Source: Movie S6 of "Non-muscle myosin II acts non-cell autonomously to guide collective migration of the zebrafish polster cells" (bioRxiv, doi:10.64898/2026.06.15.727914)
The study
The polster is a group of about two hundred mesenchymal-looking cells that migrate together towards the animal pole during zebrafish gastrulation, each emitting actin-rich protrusions. The authors inhibit non-muscle myosin II (NMII), transplant cells and use live imaging to ask what NMII does in this migration.

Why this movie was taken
It is part of the description of where NMII lies inside polster cells. Polster cells from Tg(actb2:myl12.1-EGFP) embryos expressing Lifeact-mCherry were transplanted into the shield of unlabelled wild-type hosts and imaged live by confocal microscopy during migration; no NMII inhibitor is mentioned. Left panel: merge of Myl12.1-GFP (green, NMII regulatory light chain) and Lifeact-mCherry (magenta, F-actin). Right panel: Myl12.1-GFP alone in a dark purple to yellow colour scale, apparently brighter for stronger signal. The printed clock runs from 0 to 190 s, with about 20 distinct images (roughly 10 s apart, inferred). Scale bar 5 µm. The animal pole direction is not marked in the frames shown.

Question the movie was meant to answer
How is NMII distributed within a polster cell relative to F-actin, and does this distribution change over time?

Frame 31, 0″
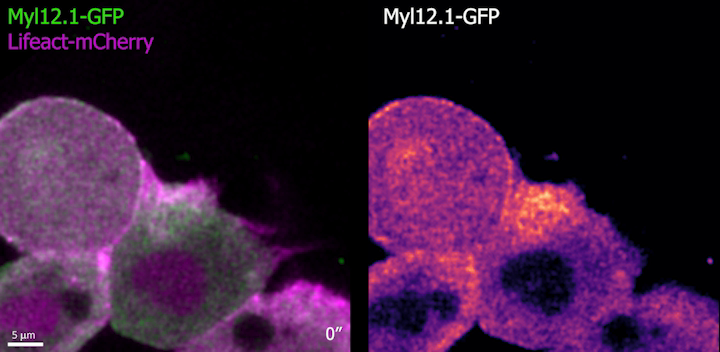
The polster cell at the centre of this small donor group is already polarised, with NMII concentrated in one actin-rich region of its free edge. Polster cells advance by pushing out protrusions of polymerising F-actin. NMII assembles into bipolar minifilaments that pull on actin; in other migrating cells it contracts the cortex or rear, or works behind the leading edge to drive retraction and load adhesions. The movie asks where NMII sits relative to F-actin here, and whether that changes within minutes.

Myl12.1-GFP is strongest as a patchy meshwork between the nucleus and the broad, Lifeact-rich edge beside the round neighbour. Its brightest foci lie slightly inside the outermost actin, as expected if contractile filaments assemble behind newer actin. Thin actin processes on the cell's other flank carry little detectable Myl12.1. The reporter also fills the cytoplasm, probably as an unassembled pool, and is excluded from the nucleus.

The round neighbour has a thin, fairly even NMII cortex and no visible nuclear exclusion; it may be in mitosis, or the optical section may miss its nucleus. Unlabelled host cells may occupy the dark surroundings. One frame cannot tell whether the NMII-rich region is extending or retracting.

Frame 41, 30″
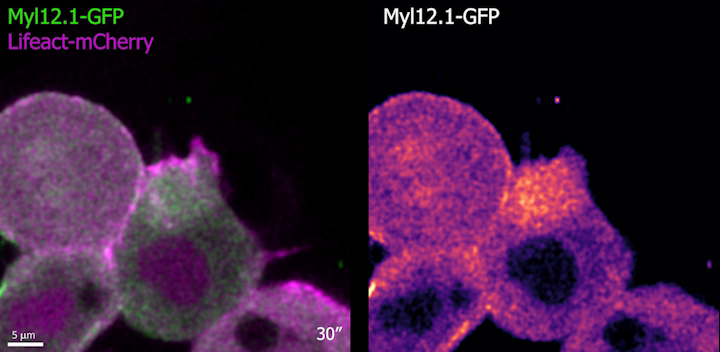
The central cell is extending its NMII-rich region, which answers the question left open at 0″: NMII is abundant here while the protrusion grows, so enrichment alone does not mark retraction. Over 30 s the edge pushes outward by roughly 3–4 µm, and a pointed corner reaches further. The nucleus follows by about 1.5 µm. The round neighbour shifts only about 0.6 µm, so group drift explains less than half of that and the cell body is already being carried forward.

F-actin and NMII also separate more clearly. Lifeact now concentrates in a thin rim and the pointed tip, where polymerisation probably drives the advance, while Myl12.1 fills the protrusion behind it, down to a fairly sharp boundary near the nucleus. The tip itself carries little Myl12.1. NMII foci rearrange within this zone from one time point to the next, suggesting turnover or flow, though 10 s sampling cannot distinguish them. NMII may be tensing the protrusion's base or adhesions, but no contraction is visible yet.

On the other flank, the thin actin processes dwindle to one prominent spike, still without detectable NMII.

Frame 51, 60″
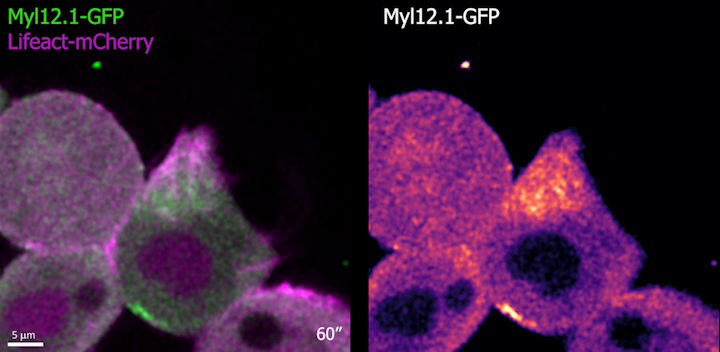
The central cell builds a second NMII pool, a cortical patch on the side opposite its protrusion. Myl12.1 appears there as small foci by about 40″, then brightens and spreads along the membrane into a band roughly 4 µm long at 60″. Lifeact shows no matching rise, so NMII is probably being recruited to, or assembling on, existing cortex. The rear edge and nucleus both advance by about 1 µm over these 30 s while the neighbours hardly move, so the body keeps coming forward as the patch forms. Contraction there could help, but the nucleus was already advancing before the patch appeared, so traction from the front is as likely. A similar cortical band on the lower neighbour fades over the same interval, suggesting these patches are short-lived.

At the front, the broad, ragged edge narrows into a cone whose tip gains another 2 µm or so. F-actin now extends back from the tip in longitudinal streaks, overlapping the persistent Myl12.1 meshwork; the tip stays NMII-poor. NMII pulling might be bundling this actin, though tip-focused polymerisation could also narrow the protrusion.

The NMII-poor side spike shortens, leaving an actin streak inside the cell's corner.

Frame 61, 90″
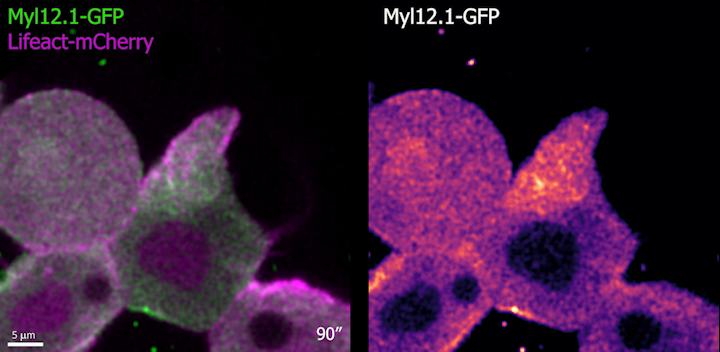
The central cell is steering its protrusion while its rear NMII pool fades from a band to one focus. The cone's tip broadens by 70″ and forms two actin-rich lobes by 80″. The lobe farther from the round neighbour then outgrows the other, leaving a hooked tip that lies about 6 µm from its 60″ position, mostly sideways. Local actin polymerisation probably drives this choice. Myl12.1 follows: its meshwork spreads forward into the new shaft, with foci close to the tip by 90″, while the newest lobe at 80″ is still NMII-poor. Most actin streaks give way to a Lifeact rim, so any NMII-bundled cables were short-lived.

The rear patch stays bright until about 70″ and falls to roughly a third of its peak content at 80″. By 90″ it is a faint line, but one focus on it is nearly as bright as the earlier band, so the pool has condensed rather than vanished. The rear edge there flattens and moves inward by about 1 µm, consistent with a brief contraction, though the nucleus and an adjacent cell shift similarly. That lower neighbour meanwhile regains cortical NMII bands, so these pulses appear to recur.

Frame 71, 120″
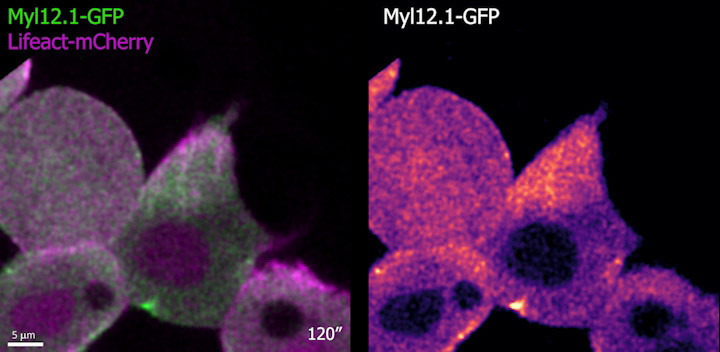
The central cell's protrusion stops advancing and its tip thins, while NMII gathers again at the rear. By 110″ only a narrow process, poor in Lifeact and NMII, extends beyond the cone, and the actin-rich end lies about 1–2 µm behind it. This suggests the cytoplasm is withdrawing from a retraction fibre, though the tip may be leaving the focal plane. Myl12.1 fills the cone almost to its apex, and its bright foci near the nucleus fade by 120″. NMII could now be pulling the front back, but the cone's base has not contracted.

The remaining rear focus grows into a compact clump about 2 µm wide, beside the lower neighbour. The cell corner there becomes more pointed, consistent with local cortical contraction, perhaps against a contact. A fainter NMII streak with small foci also lines the side next to the right-hand neighbour, just behind the corner that carries an NMII-poor actin process. Cortical pools therefore form at more than one place, both of them near neighbours.

Beside the round neighbour, the edge of another donor cell enters the field. It gains a Lifeact-rich margin with Myl12.1 behind it by 120″, but most of that cell is cut off, so it cannot show whether a protrusion there is organised like the central cell's.

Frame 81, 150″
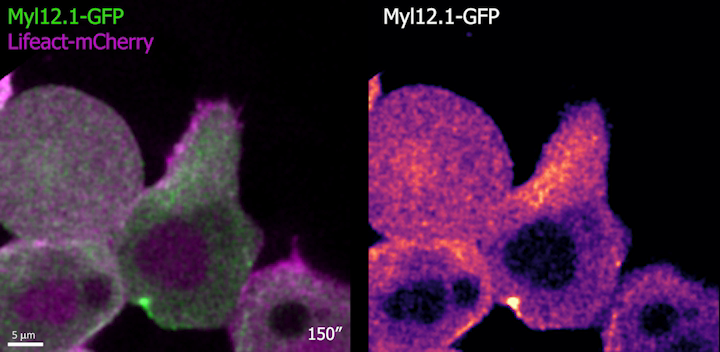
The central cell rebuilds its front rather than withdrawing it, so the stall noted at 120″ was a pause. A second actin-rich spike emerges at 130″ on the flank facing the round neighbour, both spikes flank the tip at 140″, and by 150″ the gap is filled by a blunt, Lifeact-rich end about 5 µm wide. Reach hardly increases. Local polymerisation probably fills in between spikes, which are NMII-poor, as earlier tips were.

Behind them, the cone narrows into a column: its neighbour-facing flank moves inward by about 2–3 µm near the base, opening a cleft beside the round cell. Myl12.1 remains strongest along this side of the base, so contraction may be pinching the neck, although reshaping by the new front could also do it. The nucleus barely moves.

The rear NMII clump persists and becomes more compact, outlasting the earlier patch without clear rear retraction. The side spike disappears, while the neighbour on that side forms a new Lifeact-rich spike with little NMII.

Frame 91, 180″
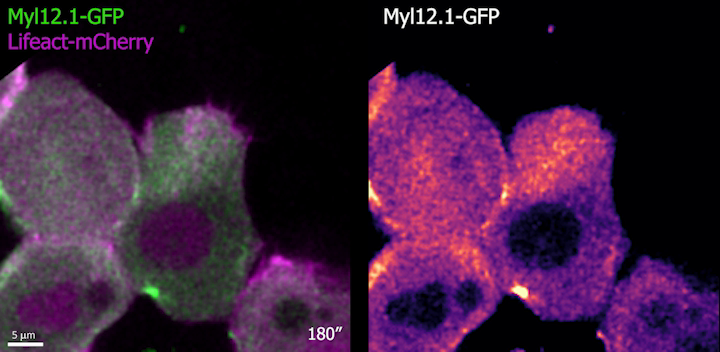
The central cell now shortens and moves its body forward: the nucleus advances by about 2.5 µm, mostly after 160″, and the rear by 1–2 µm, while the tip gains no ground and the lower neighbour's nucleus barely moves. The rear NMII clump enlarges and brightens as that corner advances, so contraction there probably helps, although traction from the front could also pull the body.

The neck narrowing was temporary. A faint, actin-edged, NMII-poor process appears by 170″ in the cleft beside the round neighbour; by 180″ a rounded lobe containing Myl12.1 fills the gap. Lifeact persists inside along the old flank, so pressure may have assisted polymerisation.

The round neighbour elongates and gains NMII foci on opposite sides, one at its contact with the central cell. This might be early cytokinesis, but there is no furrow, and contact-driven contraction remains possible.

The right-hand neighbour's spike broadens into an NMII-poor actin edge.

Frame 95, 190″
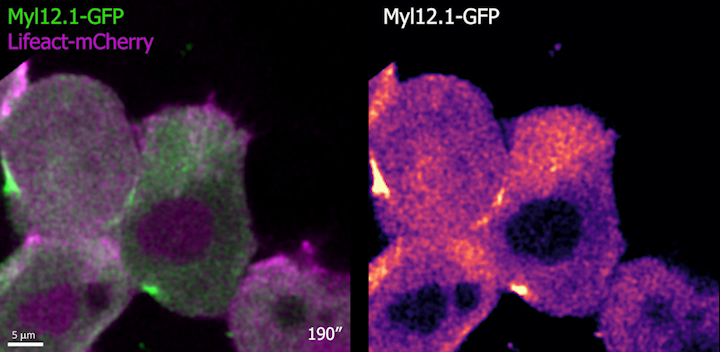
The round neighbour now looks more like a cell starting cytokinesis. Its outer NMII focus grows into an intense wedge about 5 µm long and moves inward by roughly 1 µm, while NMII at its contact with the central cell lengthens into streaks. Two facing cortical pools closing on a cell with no visible nucleus would fit an optical section through an assembling contractile ring. Lifeact shows no equally strong rise. There is still no clear paired furrow or separated chromosomes, so local or contact-driven contraction remains possible, and the contact signal may belong to either cell.

The central cell keeps shortening: its nucleus and rear advance by a further 1 µm or less while the tip holds. The rear NMII clump persists but shrinks slightly. NMII still fills the protrusion, whereas the fresh Lifeact-rich spike and a thin process in the cleft remain NMII-poor. Over the movie, then, its front pool persists and remodels while cortical pools come and go, but their forces are only inferred.

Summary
A polster cell moves by pushing out a protrusion with polymerising F-actin and bringing its body forward. Here, the central cell keeps Myl12.1-rich material between its nucleus and a thinner, Lifeact-rich edge. The protrusion extends from 0–60″, then bends and grows unevenly to about 90″. It stalls around 120″, rebuilds a blunt end by 150″ and broadens by 190″. The body advances in two phases: the nucleus moves about 4 µm by 110″, alongside extension, pauses or slips back slightly until 150″, then moves 3–4 µm more to 190″ while the tip holds and the cell shortens. The lower neighbour and the round neighbour's outer edge advance by less than about 2 µm in that direction, so most of the roughly 7 µm is the cell's own movement.

A second NMII pool is cortical and variable. A rear patch appears by 40″, peaks as a band near 60″, dwindles to a focus by 80–90″, then regrows as a clump that persists from 120–190″. A fainter streak lines the side near the right-hand neighbour around 100–130″. Some contraction is plausible when the body advances, but the first advance began before the rear patch, and neither traction nor tension was measured. Mean Myl12.1 in the protrusion changes by only about a tenth through extension, pause and shortening, while cortical pools change within tens of seconds.

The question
The movie answers this partly: it shows the distribution clearly in one cell, with limited support from neighbours. NMII is cytoplasmic, largely absent from the nucleus, enriched in the protrusion and concentrated in cortical foci. Within the protrusion it is usually strongest in the middle and base, a few micrometres behind the Lifeact-rich front. It overlaps F-actin there (0″, 60″), but the newest tips and thin spikes are Lifeact-rich and NMII-poor (30″, 150″, 190″). The rear patch shows the reverse, strong NMII without a matching Lifeact rise (60″, 120–190″). The distribution does change: the front zone persists but remodels, while cortical foci appear, fade and regrow. In the study's companion Movie S5, another polster cell's rear cortical NMII also brightens, fades and returns within about 100 s. One optical plane, few cells and no inhibition here leave function and frequency open.

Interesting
1. The rear NMII clump sits beside the lower neighbour, a streak forms near the right-hand neighbour, and others at the round neighbour's contact by 190″. Contacts might locally activate NMII. Confidence is low, since shared boundaries hide which cell owns the signal. Mosaic labelling, Rho activity sensors and comparison with isolated cells would test this.

2. NMII is enriched during extension and ends fairly sharply near the nucleus. It might stabilise the protrusion: in migrating neutrophils, NMII forms lattice-like assemblies at the leading edge, distinct from rear bundles, and cytosolic GFP shows no such enrichment [PMC13015316]. Here the signal might still partly reflect more accessible cytoplasm, since Lifeact is also brighter in the protrusion than beside the nucleus. The enrichment is clear, its cause uncertain. Ratio imaging against a cytosolic marker, photobleaching and acute local NMII inhibition could separate these.

3. The round neighbour has no visible nucleus and gains an intense NMII wedge by 190″, opposite its contact with the central cell. It may be entering cytokinesis; confidence is low to moderate, without a paired furrow or visible chromosomes. Longer z-stacks with a histone marker would decide, and show whether division alters the central cell's migration.

